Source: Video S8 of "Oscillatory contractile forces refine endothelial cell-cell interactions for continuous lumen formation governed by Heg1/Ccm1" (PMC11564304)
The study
The authors film living, anaesthetised zebrafish embryos while neighbouring endothelial sprouts join to form the dorsal longitudinal anastomotic vessel (DLAV). They ask what actomyosin forces and the cerebral cavernous malformation-related genes heg1 and krit1 (ccm1) do at contacts between endothelial cells and in lumen formation.

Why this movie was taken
It shows a krit1 mutant, for comparison with matching movies of wild-type and heg1 mutant embryos. Green is Cdh5-Venus, a live reporter of VE-cadherin that marks endothelial cell-cell junctions; no other marker is shown. The authors look at junctions between two tip cells and between tip and stalk cells, and at the luminal pockets that junctions surround. Single panel, confocal microscopy (40x water immersion), imaged from 30 h post-fertilisation. The printed clock runs from 00:00 to 87:45, read as min:s, which over 82 frames is about 65 s per frame. No scale is given.

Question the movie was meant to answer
In a krit1 mutant, how do the shape and size of endothelial junctions, and of the areas they enclose, change over time?

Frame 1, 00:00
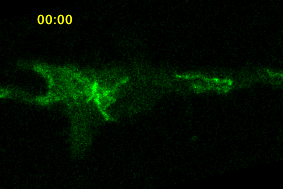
Endothelial sprouts are linking up along the back of the embryo to build the DLAV. Each intersegmental sprout climbs between the somites with a tip cell leading and stalk cells behind. At the top, tip cells reach along the body axis and adhere to their neighbours through VE-cadherin. In wild-type fish, such a contact starts as a spot or patch and opens into a ring around new apical membrane, where a luminal pocket forms; rings then elongate and meet other junctions, giving a continuous vessel. Actin supplies protrusion and, with myosin, tension. Krit1 acts with the receptor Heg1 at junctions. In cultured endothelium its loss raises Rho/ROCK activity and stress fibres (PMC9105545), but at zebrafish junctions Heg1 and Krit1 are thought to sustain contractility, partly by keeping ROCK2 there (PMC11550478). So a mutant junction could be too slack rather than too tense.

Here contact has already been made, but the junctions remain discontinuous. A sprout's faint stalk rises into a broad cell sheet, whose diffuse Cdh5-Venus probably reflects non-junctional membrane or intracellular reporter. Near its top, VE-cadherin concentrates in a branched, angular junction, probably tip-to-stalk because it sits where the stalk meets the tip cell, with small, poorly resolved enclosed areas. Farther along, a narrow, elongated loop with uneven signal is probably a tip-to-tip contact. Whether either encloses open lumen, or is abnormal, one frame cannot tell.

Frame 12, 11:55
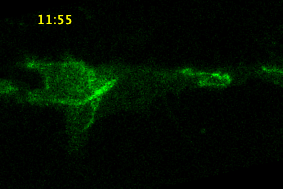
The junction network at the sprout top reorganises within minutes: in front of a bright VE-cadherin node, two neighbouring junction lines draw together and the small pocket between them closes. The gap is still visible at about 04:20, narrows to a sliver by 07:35, and by 11:55 one thick, straight bar remains. Actomyosin pulling along the junctions could do this, but so could slack membranes zippering together or a contact tilting; no tension is measured here, and Krit1 loss may weaken rather than strengthen pulling at junctions (PMC11550478).

Meanwhile, the lower limb swings round and lengthens down the stalk, suggesting that a stalk contact is extending as cells shift over one another. VE-cadherin also lines up along the lower and upper edges of the diffuse region. That revises my reading of a simple cell sheet: it is probably one large junction-bounded area between tip and stalk cells, with apical membrane inside, though open lumen remains unproven. The node then joins this area to the small closing pocket, so a ring pinched or twisted into two unequal lobes is another possible reading.

The distant loop, probably tip-to-tip, flattens by about 09:45 and reopens by 11:55, without net expansion.

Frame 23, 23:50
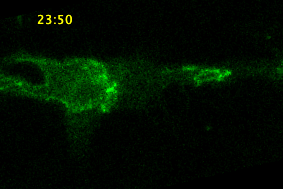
The large junction-bounded area at the sprout top rounds up and widens as the thick VE-cadherin bar beside it breaks down. By about 14:05 the area's lower border has separated from the bar, which shortens, steepens and, by 23:50, becomes bright patches along a convex edge. The stalk limb did not keep extending, as I had suggested: its lower end withdraws toward the bar, clearly by 19:30, and merges into that edge. Contacts are therefore being redistributed, probably as cells slide over one another while actomyosin shortens some junctions. Growing apical membrane or fluid pressure could push the border outward, but a contact turning from edge-on to face-on would also look broader and patchier.

Behind this area, endothelial strands increasingly frame a dark space. Lacking even diffuse reporter, it is more likely a gap between cell processes than lumen, though one marker cannot decide.

The probable tip-to-tip loop blurs, flattens and reopens with an angular outline, still without sustained expansion.

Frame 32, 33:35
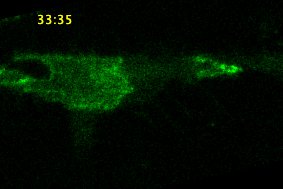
The contact facing the neighbouring sprout loosens from a concentrated junction into a broad zone of VE-cadherin. Its brightest cluster persists to about 27:05, breaks up by 28:10 and is gone by 30:20, while diffuse reporter builds up just inside the edge and the border advances toward the neighbour, ending as a blunt point at 33:35. The lower border stays fairly distinct, so general focus loss is an unlikely cause. The cells may be spreading over each other, so that a contact once seen edge-on now overlaps face-on; junction disassembly with VE-cadherin internalised is an alternative. The area has grown modestly, but its diffuse signal still does not prove open lumen.

Behind it, the dark space persists, and VE-cadherin gathers in a patch on the strand below, probably a separate junction.

The probable tip-to-tip loop becomes a wedge: its far end condenses into a bright tip by 33:35, while its arms diverge toward the sprout. Local contraction could cause this, but the loop still shows no clear, sustained opening.

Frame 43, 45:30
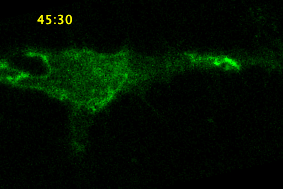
The probable tip-to-tip loop kinks and then collapses instead of opening. Its lower arm shortens toward the far end by 37:55, a VE-cadherin link then joins the two arms, and by 39:00 the outline is a zigzag, with a triangular pocket meeting a bright far bar at a pinch. One pocket is a tiny ring at 43:20–44:25; by 45:30 the contact is a narrow, bright bar with a thin tail toward the sprout and barely any enclosed area. A slack junction could fold or twist into such a figure, seen here in projection; contracting junctions, zippering membranes or a ring tilting edge-on could also close it. Which applies is not measured here.

At the sprout top, the loosened contact tightens again: the blunt point withdraws and, from about 41:10, VE-cadherin forms a defined, straightening oblique border. The earlier loosening was therefore reversible, which argues against lasting disassembly. Fine filopodia fan out below the cell bridge through much of this interval, from 34:40, so the cells remain protrusive.

VE-cadherin sharpens around the dark space's front edge, making a junctional ring there more plausible than I had suggested. Low on the stalk, a faint VE-cadherin spot appears by about 44:25.

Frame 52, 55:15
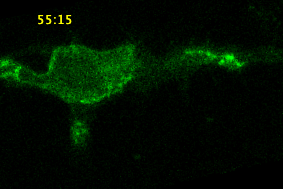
The endothelial cells at the sprout top pull their contacts into one smoother, more continuous boundary. The VE-cadherin hook over the dark space loses its overhanging arm by about 49:50, straightens into an upright border by 52:00, and by 55:15 runs into the area's upper edge. Below, the pointed corner rounds into a convex border between 48:45 and 52:00. Actomyosin tension along a linked junction, outward pressure or cell sliding could each do this; a more complete rim fits a large junctional ring, but not proven lumen.

The strand above the dark space is now very faint, which weakens my suggestion of a junctional ring there and favours a gap between cell processes. Farther back, VE-cadherin forms a small, angular loop.

On the stalk, VE-cadherin builds from a faint spot into an elongated, loop-like cluster. Its upper end climbs quickly toward the sprout top while its lower end stays near the lowest visible part of the stalk. A stalk contact may be forming or enlarging, or an existing stalk ring may be sliding up into the imaged depth; junctions detach in ccm1-knockdown sprouts (PMC8380458), but no detachment is seen here.

The probable tip-to-tip contact stays compact until about 54:10, with no lasting pocket, while transient filopodia extend below the bridge and, around 48:45, below this contact.

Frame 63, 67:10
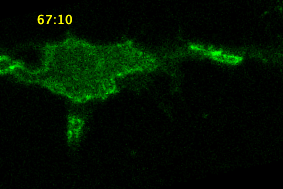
The endothelial cells push the large junction-bounded area toward the neighbouring sprout, so last interval's smoothing was only temporary. VE-cadherin along the lower front border kinks from 57:25 into a step. Above it, the front advances early in the interval, pauses between about 59:35 and 62:50, then moves on and tapers to a point by 67:10; below it, the remaining corner becomes a small lobe with a loop-like outline. Uneven pulling, with one part of the junction held back while the front cell spreads, could produce this step, as could cells sliding over each other or a slack border buckling. Long, fine filopodia are clear again beneath the bridge from 62:50, supporting active protrusion, though lumen is still unproven.

The probable tip-to-tip contact straightens and reopens only in its far half, as a lens-shaped pocket beside a bright VE-cadherin node, with a thin line continuing toward the sprout. The pocket is clearest around 65:00–66:05 and is a slit again by 67:10. Such a pinched, lopsided ring fits a fold or twist, but a ring viewed obliquely would look similar.

On the stalk, the VE-cadherin cluster resolves into linked small loops and lengthens modestly toward the sprout top, supporting a growing stalk contact.

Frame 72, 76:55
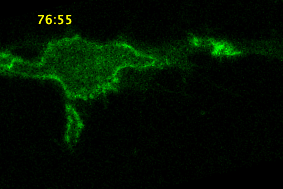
The stalk endothelial cells reshape their contact, bringing it close to the large junction-bounded area. The linked small loops become an arch by 71:30, then a slender VE-cadherin loop with a dimmer interior, whose upper end stops just short of the area's lower border at 76:55. It lengthens only modestly now, but keeps its enclosed area, which makes it the most persistent small ring so far. The remaining gap carries weak signal only, so nothing shows that the two contacts fuse, and open lumen remains unproven.

The large area's earlier step straightens by about 70:25, but its lower border then bows inward, first behind the stalk by 73:40 and then in front of it from 75:50, leaving a narrow point toward the neighbour. Inward curves between attached corners would fit actomyosin tension; cell sliding or local membrane withdrawal could also produce them. Fine filopodia persist below the bridge.

The probable tip-to-tip contact loses its slit shape: VE-cadherin condenses at a central kink by 70:25, its arms look crossed there at 73:40, and it then broadens into a cluster with tiny pockets. By 76:55 it is only weakly linked to a smaller patch nearer the sprout. A junction folding or twisting on itself would look like this, as would uneven contraction or rotation of the ring.

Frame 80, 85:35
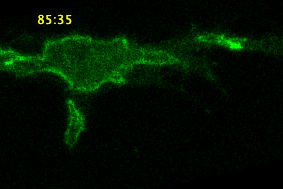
The front endothelial cell keeps spreading along the DLAV path, and the large junction-bounded area follows as a narrow extension. Its tip moves toward the neighbouring sprout, with nearly parallel VE-cadherin borders behind it. From 82:20 its upper border notches into a corner, and the lower lobe sharpens, leaving a wide body and slim neck. The area hardly grows while the neck lengthens, so it is changing shape rather than swelling. Tension between anchored corners could shape this, as could cell overlap; lumen remains unproven. From about 81:15 a faint process grows out beneath the bridge, thinning into filopodia-like strands by 85:35, so protrusion continues.

The probable tip-to-tip contact stays a compact block until 81:15, then flattens into an oblique bar, rejoined to its smaller patch. Its pockets are again lost, by contraction, zippering, folding or tilting.

The stalk loop stays slender and does not fuse with the large area: a narrow gap persists between them while the area's lower border and the loop's upper end shift upward together.

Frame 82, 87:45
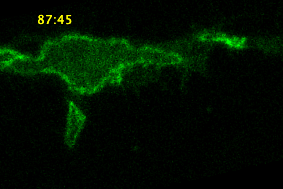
The endothelial cells mostly hold their contacts in this last, short interval. The front of the large junction-bounded area barely advances and its tip blunts, while the sharp upper corner at the base of its neck softens and the lower lobe draws in against the border. Local junctional tension could shift this way, as could small cell movements. Beneath the bridge, the long filopodia-like strands shorten to a ragged edge with short spikes, so that protrusion was transient.

The stalk loop keeps its length and becomes more angular, with a clearer outline around its dimmer interior. It remains separate from the large area, with no sign of fusion.

The probable tip-to-tip contact is still a compact oblique bar. Over the whole movie it repeatedly opened, kinked and collapsed without lasting expansion, whereas the stalk contact elongated. Flattening alone is not a mutant trait: in the matching wild-type movie the tip-to-tip ring also narrows to a line, but it then reopens and lengthens. The missing recovery here would fit weakened or poorly balanced junctional forces after Krit1 loss, but one embryo without a force, actin or lumen marker cannot show it.

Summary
Endothelial tip cells join neighbouring sprouts along the embryo's back. VE-cadherin holds their contacts while actomyosin protrudes and pulls; junction rings normally surround new apical membrane and elongate until pockets connect. In this krit1 mutant, contacts already exist at 00:00 but remain discontinuous. At the sprout top, a branched junction, probably tip-to-stalk, condenses into a bar by 11:55, then breaks down as a large junction-bounded area rounds up by 23:50. Its front loosens around 28:10–33:35, tightens again from 41:10, and forms a smoother boundary by 55:15. The front cell then spreads toward its neighbour, drawing the area into a pointed extension by 67:10 and a narrow neck by 85:35. The probable tip-to-tip loop repeatedly flattens and reopens, kinks into a zigzag by 39:00, collapses by 45:30, and ends as a compact bar. On the stalk, VE-cadherin builds up by 55:15 and becomes a slender loop by 76:55, still separate from the large area at 87:45.

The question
The movie answers partly. Junctions in this mutant keep changing shape, and their enclosed areas follow different courses. The large area grows about 1.7-fold, in two steps: by rounding up and advancing its front until about 33:35, and by spreading along the DLAV path between about 55:15 and 67:10. After that it changes shape with little further growth, as its neck lengthens between kinked, inward-curving and notched borders (76:55, 85:35, 87:45). The probable tip-to-tip contact encloses small, short-lived, pinched pockets and ends no longer than it began (00:00, 23:50, 45:30, 87:45). The stalk contact elongates and keeps an enclosed area (55:15–87:45). The mutant is therefore not simply unable to enlarge junctions. In the matching wild-type movie the tip-to-tip ring also flattens, around 27–40 min, but then reopens and roughly doubles its starting length by about 65 min. The likely mutant difference is thus failure to recover and elongate, not flattening itself. The heg1 movie shows an irregular, subdivided tip-to-tip ring that widens. One embryo per genotype, tilted contacts, unproven lumen and the missing scale limit this comparison.

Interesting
First, the stalk loop persists while the tip contact kinks and collapses. Heg1 and Krit1 are thought to sustain contractility at zebrafish junctions (PMC11550478), so the tip contact may fold because it is slack; in the authors' companion movie, kinked junctions of a krit1 mutant straighten after RhoA is activated by light. I am confident of the difference between contacts here, but not of its cause, and the stalk loop may partly be an older ring sliding into view. Junction recoil after laser cutting, with a myosin reporter, could test it in mutants and siblings.

Second, diffuse Cdh5-Venus fills the large area more strongly than the adjoining bridge. This could be apical membrane carrying non-junctional VE-cadherin, or overlapping cells. The corresponding area in the wild-type movie also carries diffuse signal, so its presence alone does not show failed clearance. Podocalyxin labelling, mosaic cell labelling and dye injection into the circulation would separate apical membrane, overlap and open lumen.

Third, the front junction loosens and re-forms within roughly 15 minutes, while fine filopodia come and go beneath the bridge from the first minutes to the end. Because protrusion is nearly continuous, its timing does not link it to contact remodelling. Faster volumetric imaging with an actin reporter, and Arp2/3 or ROCK inhibition, could test for a link.

